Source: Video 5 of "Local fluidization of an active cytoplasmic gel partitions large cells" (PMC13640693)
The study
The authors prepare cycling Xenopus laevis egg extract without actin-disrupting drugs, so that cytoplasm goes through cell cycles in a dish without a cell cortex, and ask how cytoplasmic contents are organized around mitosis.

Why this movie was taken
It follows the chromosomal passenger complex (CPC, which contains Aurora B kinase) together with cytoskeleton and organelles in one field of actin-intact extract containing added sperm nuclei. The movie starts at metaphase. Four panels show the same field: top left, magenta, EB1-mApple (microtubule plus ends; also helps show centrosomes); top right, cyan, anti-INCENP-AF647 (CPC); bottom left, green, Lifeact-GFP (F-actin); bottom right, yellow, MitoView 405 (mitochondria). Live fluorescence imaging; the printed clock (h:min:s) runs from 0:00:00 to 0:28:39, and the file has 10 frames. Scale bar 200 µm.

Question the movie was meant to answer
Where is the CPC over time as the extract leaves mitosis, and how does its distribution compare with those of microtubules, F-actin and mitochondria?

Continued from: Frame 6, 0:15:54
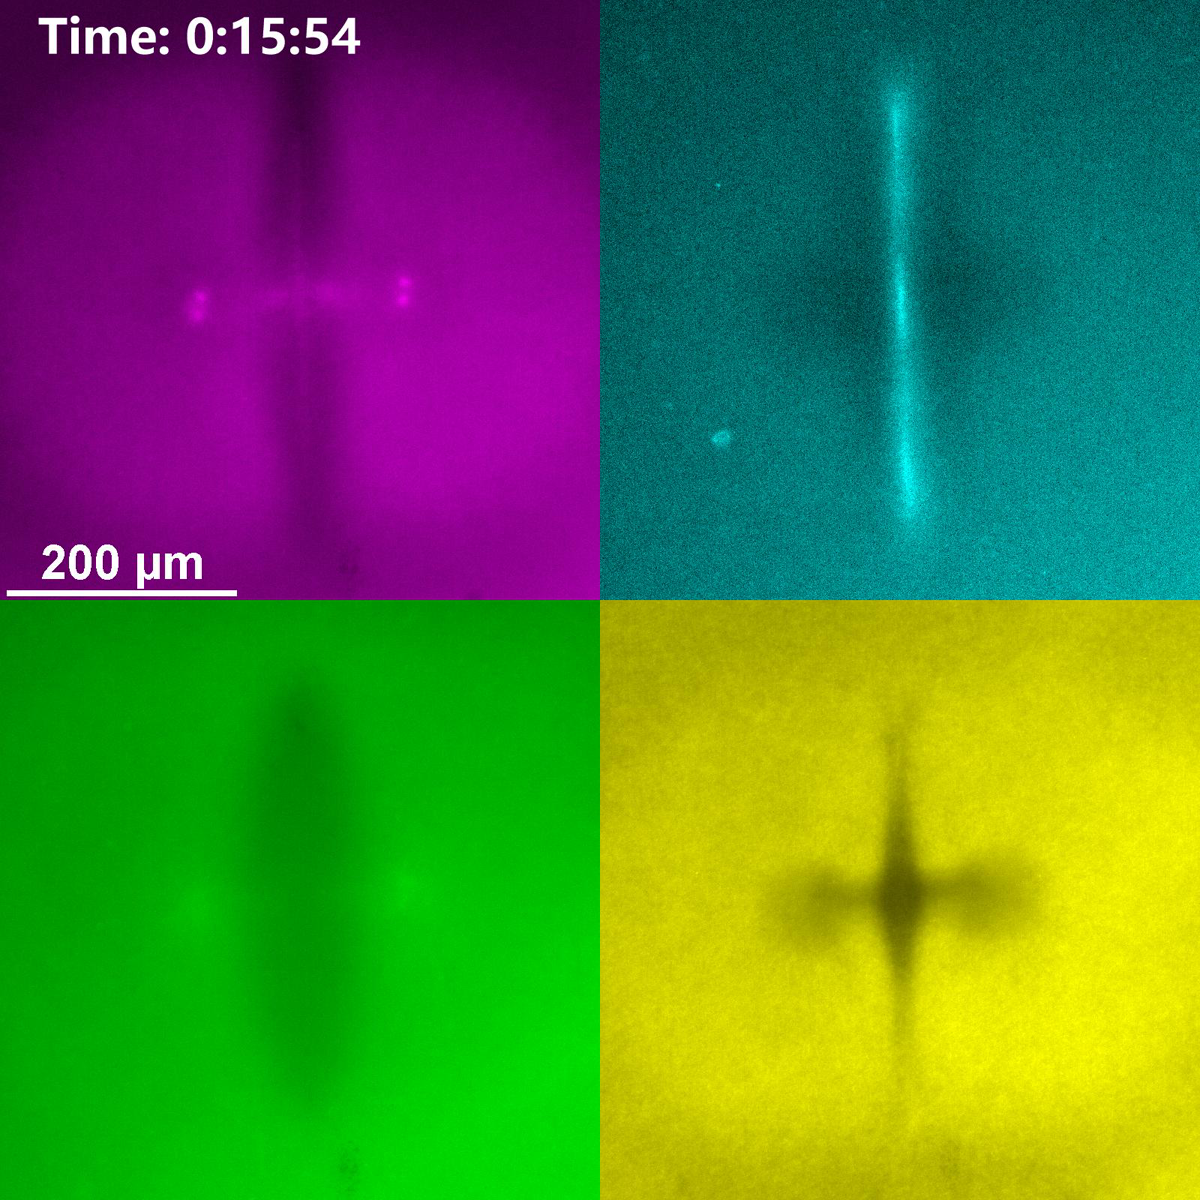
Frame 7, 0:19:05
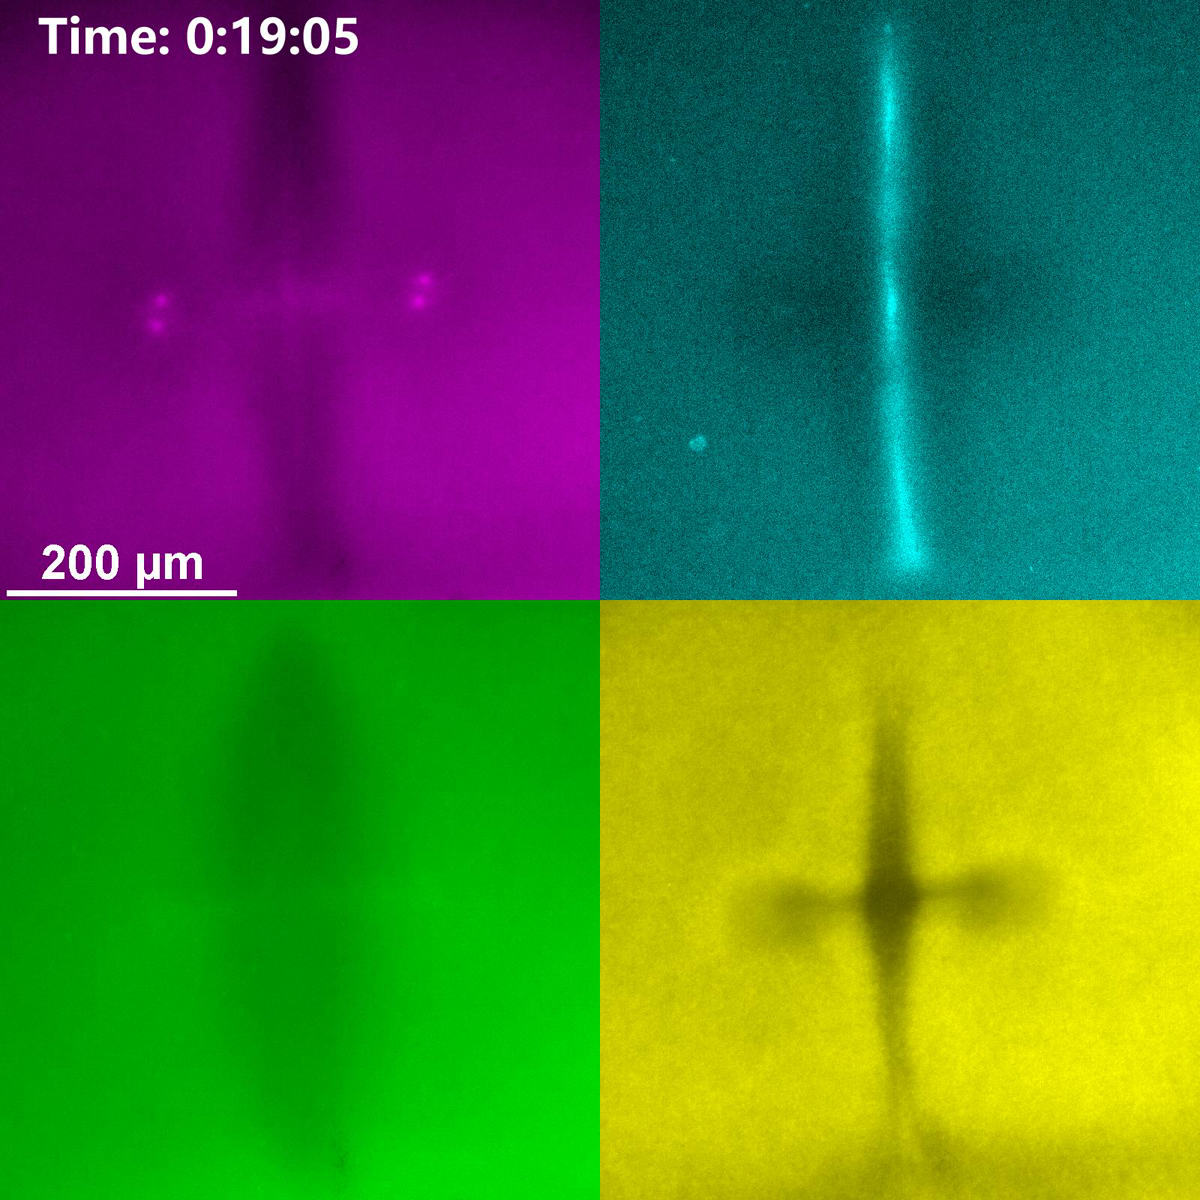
The asters keep moving apart while the CPC boundary between them lengthens, and the cytoplasm is not clearing as one rigid block. The poles have separated from about 180 to 230 µm, still 7–8 µm/min each, and the paired centrosomes from 15 to 20 µm.

CPC extends from about 385 to 475 µm, advancing roughly 12–14 µm/min per end, close to the earlier aster fronts. It has broadened, mostly away from the centre, which fits continued recruitment where plus ends meet.

The F-actin-poor lens widens from about 100 to 140 µm with little change in depth, whereas the mitochondria-free strip widens only from about 40 to 47 µm at its centre but more along its arms. Actin is therefore cleared farther than mitochondria, so shared outward transport cannot explain everything; local disassembly probably contributes.

The mitochondria-poor polar clearings persist and move outward just inside the centrosomes. INCENP background is also lower around the spindle axis, as it has been since 12:45, so membranes may be excluding both; in other extract work, an organelle-rich zone around each aster centre excludes a soluble dextran [PMC7759381]. Very faint paired spots of INCENP and Lifeact, 20–30 µm inside each centrosome pair, may be the first sign of daughter nuclei.

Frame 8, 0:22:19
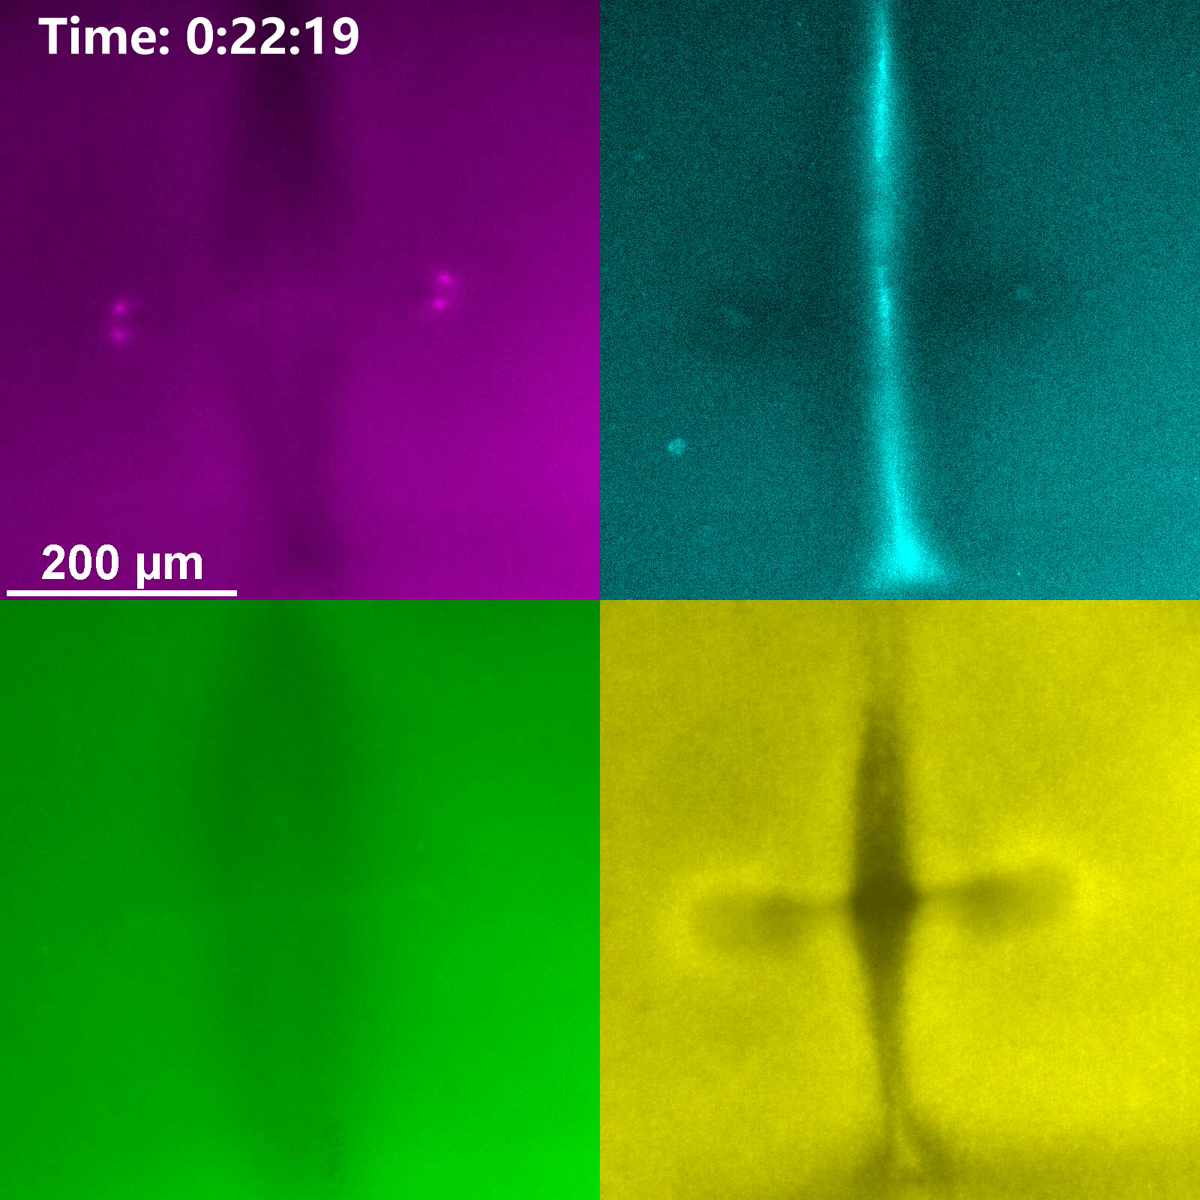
The asters are still separating while daughter nuclei probably re-form beside their centrosomes. The poles move from about 230 to 280 µm apart, still near 8 µm/min each. A compact INCENP spot is now clearer about 15 µm inside each centrosome pair, with a faint Lifeact spot at nearly the same place, probably CPC and probe imported into or retained on a nucleus. The darkest part of each mitochondria-poor clearing lies about 35 µm nearer the midplane than the spot, and each clearing is about 100 µm long, so the nuclei alone cannot explain them; surrounding membranes such as ER probably exclude mitochondria too. Mitochondria collect in a brighter rim around the clearings.

CPC runs out of view at one end, but at the other it has nearly stalled and fanned into a triangle about 70 µm wide. Mitochondrial clearing forks there too, suggesting a junction with a neighbouring aster's boundary, though the extract edge remains possible.

The mitochondria-free strip widens from about 47 to 60 µm at its centre, the F-actin-poor lens to roughly 155 µm, and the EB1-poor gap widens too. CPC stays narrow, so cytoplasm is still clearing well beyond its strongest recruitment.

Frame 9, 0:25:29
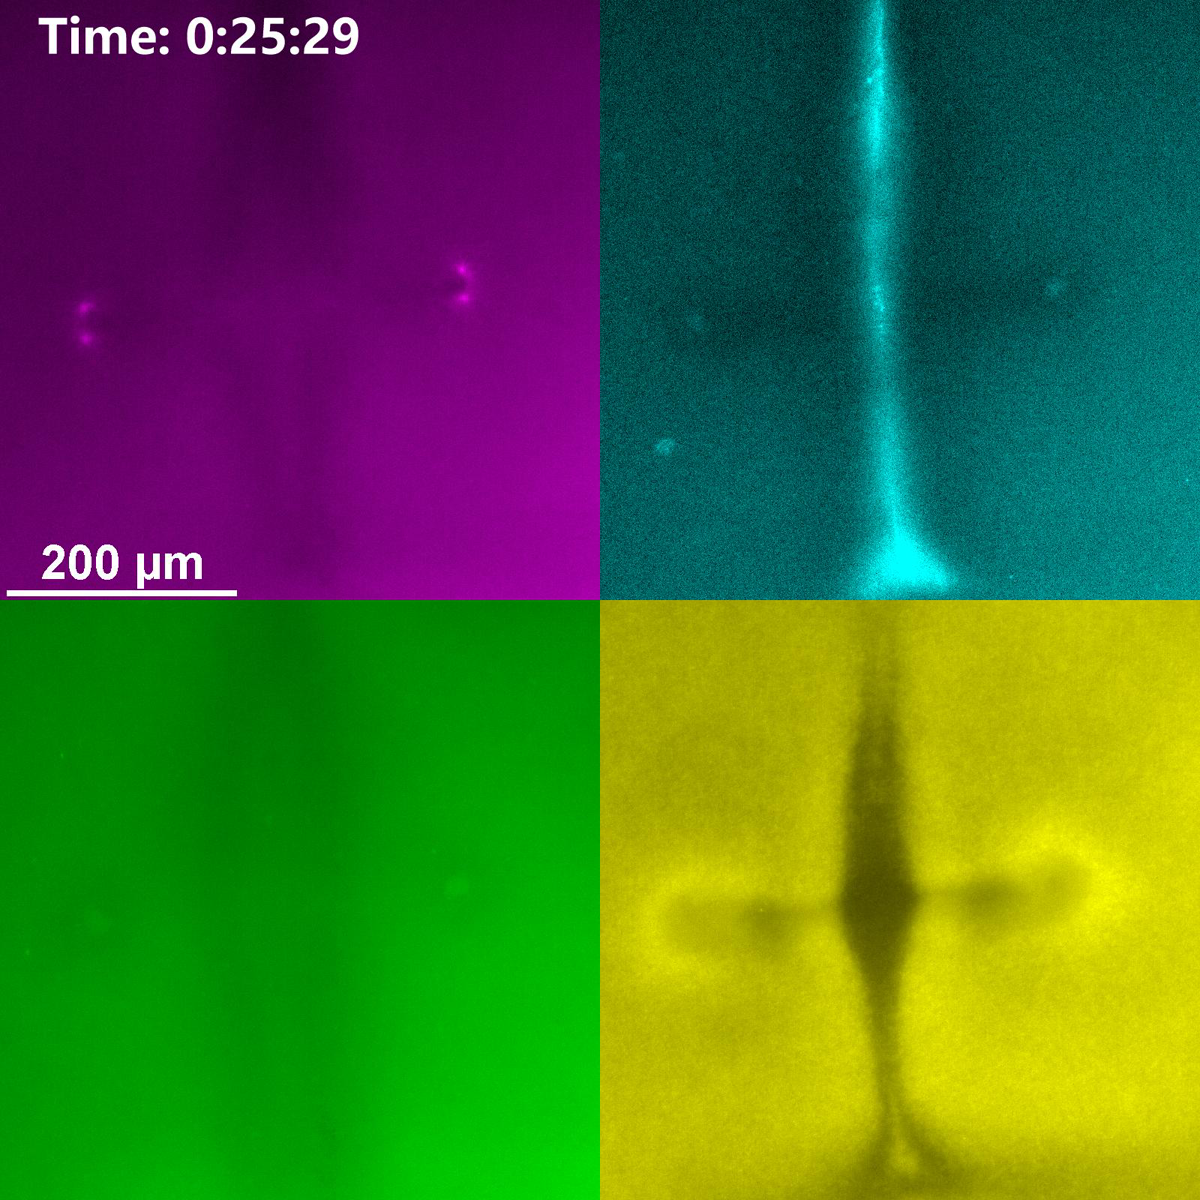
The daughter nuclei and their centrosomes are moving outward as units, still without a furrow. The centrosome pairs separate from about 280 to 330 µm, unchanged at 8 µm/min each. The INCENP spots travel slightly faster, closing from about 15 to 8 µm behind each pair, probably because dynein draws nuclei toward the centrosomes. The Lifeact spots that match them are now brighter and EB1 is low between each pair, strengthening the nuclear interpretation.

The darkest parts of the mitochondria-poor polar zones now lag about 60 µm behind the nuclei, moving outward at roughly half the speed of the centrosomes or less. They may partly be a wake left by slower organelles.

CPC along the older boundary becomes more diffuse and uneven, but intensifies in the stalled triangular end. Mitochondria persist inside that fork, so strong CPC recruitment does not itself ensure clearance. The main mitochondria-free strip still widens slightly, to about 66 µm. The F-actin-poor zone stays broad and loses only a little of its depth, while the EB1-poor gap fades more, so microtubules recover across the boundary before F-actin does.

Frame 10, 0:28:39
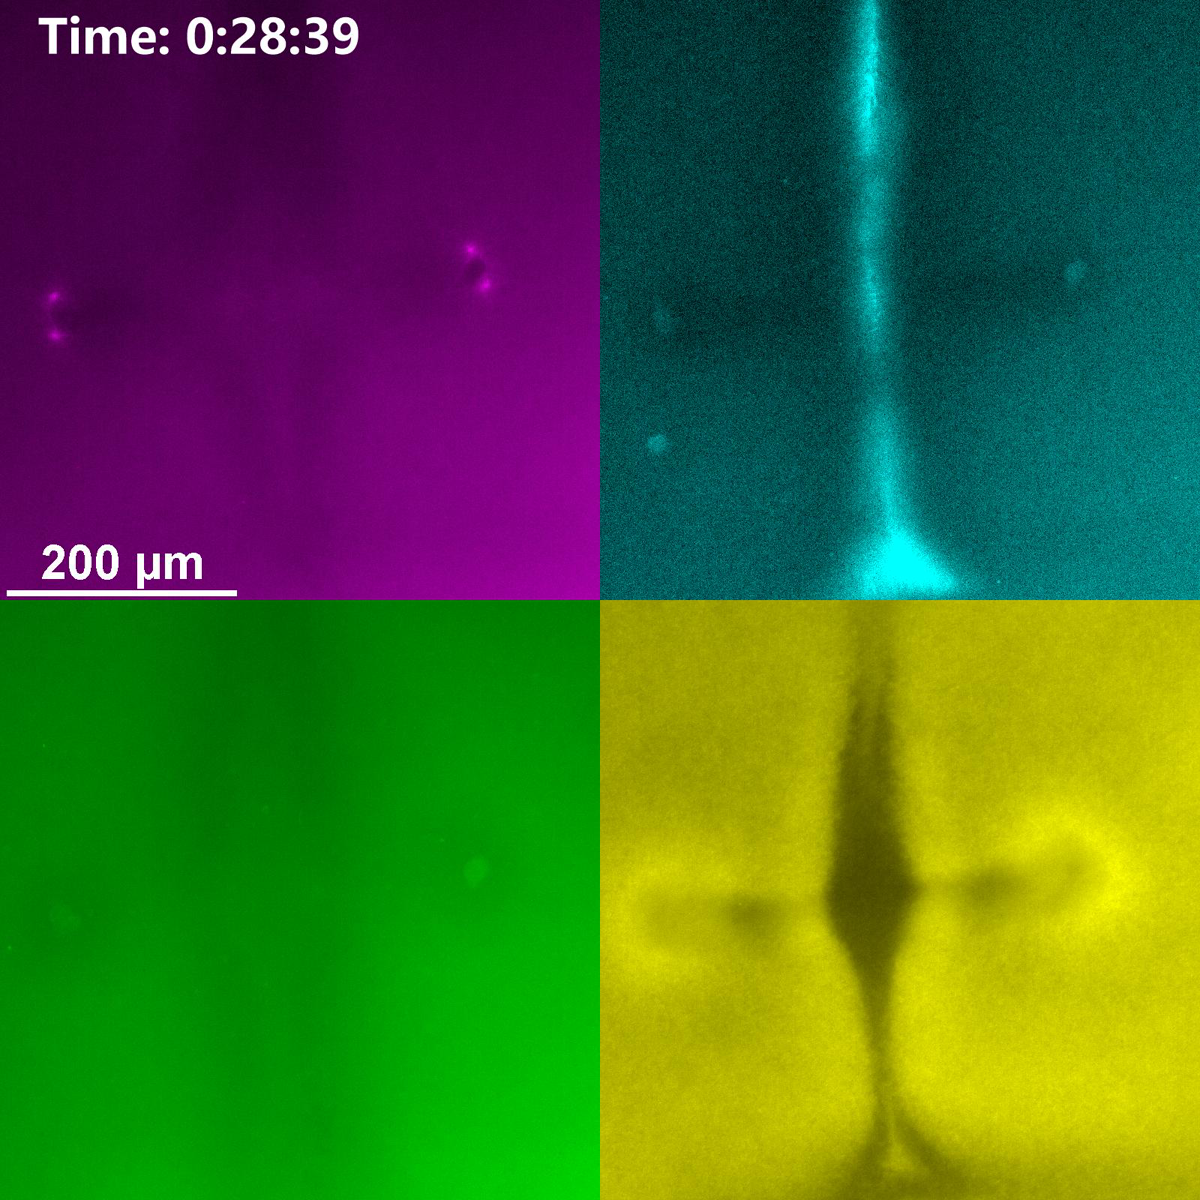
The daughter nuclei are catching up with their centrosome pairs as the pairs slow, from about 8 to 6 µm/min each, to roughly 370 µm apart. One INCENP-marked nucleus now lies almost between its centrosomes, and the other about 10 µm inside them. Centrosomes within each pair have separated from about 27 to 35 µm, probably moving to opposite sides of the nucleus ahead of the next mitosis. The Lifeact signal on both nuclei is clearer still. It probably includes probe that has entered the nucleus, since a companion recording, evidently the one with F-actin depolymerized, also shows Lifeact spots beside the centrosome pairs; it need not mean nuclear F-actin. No new spindle has formed.

Mitochondria keep withdrawing: the free strip widens from about 66 to 79 µm at its centre. The darkest polar patches now lag the nuclei by about 75 µm, supporting the wake interpretation.

CPC persists as an uneven line with its bright triangular end, and the F-actin-poor zone around it remains broad and only slightly shallower than at its peak, whereas the EB1-poor gap is faint. Thus actin and organelle partitioning outlast the sharp microtubule contrast, and CPC marks the boundary throughout without any furrow; whether it causes the clearing remains untested here.

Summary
Cycling egg cytoplasm built a spindle, then used its two asters to divide itself into territories without a cortex or furrow. From 0:00 to 6:24, CPC remained a single bar across the spindle equator, the mitochondria-poor zone around the spindle narrowed across its axis, and the asters began to expand, probably as Cdk1 activity fell. By 9:35 the asters had met, and CPC extended far beyond the original bar along an EB1-poor boundary, probably on antiparallel bundles. F-actin thinned there first, and mitochondria cleared over a growing length. From 12:45 the centrosomes moved steadily apart and began to split, each pair clearly resolved by 15:54, reaching about 370 µm separation by 28:39. Dynein pulling on asters, with actomyosin contraction, is the likely motor: inhibiting either partly blocks separation in other extract work [PMC7759381], but neither was tested here. Probable daughter nuclei, seen as matching INCENP and Lifeact spots, very faint at 19:05 and clear from 22:19, followed the centrosomes and closed in on them. By 28:39 the EB1 gap had faded, whereas the CPC line, a broad F-actin-poor zone and the mitochondria-free strip, about 79 µm wide, persisted. No second spindle formed.

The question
The movie answers where CPC goes clearly, and how it compares with the other components mostly clearly. CPC occupies the spindle equator (0:00–6:24), then the aster boundary, lengthening from about 170 µm (9:35) to 385 µm (15:54) and later past the field edge (22:19–28:39). It sits within the EB1-poor gap, the F-actin-poor lens and the mitochondria-poor strip, but is generally narrower than these zones. F-actin depletion is widest and only slightly shallower at the end than at its peak; the EB1 gap fades earlier; mitochondrial clearance starts later and keeps widening. In a companion recording, evidently the one with F-actin depolymerized, the Lifeact-poor lens is absent yet a vesicle-free strip still forms, so the lens reports real F-actin loss and organelle clearing does not require F-actin. The frames do not show CPC leaving chromosomes, because there is no DNA marker and sampling is about every three minutes. One unperturbed field cannot show that CPC causes the clearing.

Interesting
First, CPC intensity and mitochondrial clearance diverge. At 28:39 the clearing is widest beside patchy central CPC, while mitochondria persist inside the bright triangular end. Clearance may depend on boundary age or pulling history. I am confident of the mismatch, less of the cause. Inhibiting Aurora B or dynein after the boundary forms would separate establishment from maintenance.

Second, an EB1-positive bridge crosses the EB1-poor gap along the old spindle axis, strong from 9:35 to 15:54, weaker at 19:05 and faint at 22:19. The spindle remnant may keep microtubules that resist local plus-end suppression. I am confident of the bridge and moderately sure of this cause. Imaging tubulin with PRC1 and Kif20A, or cutting the bridge by laser while tracking centrosomes, would test this.

Third, mitochondria form a bright rim around each moving nucleus and leave a dark patch about 75 µm behind it. The pattern is clear, but whether it reflects a transport wake or excluding membrane is uncertain. In the companion recording without the actin lens, acidic vesicles pack around the spindle and later the centrosome pairs, so other organelles could occupy such zones. ER, acidic-vesicle and DNA markers with dynein inhibition would distinguish these.

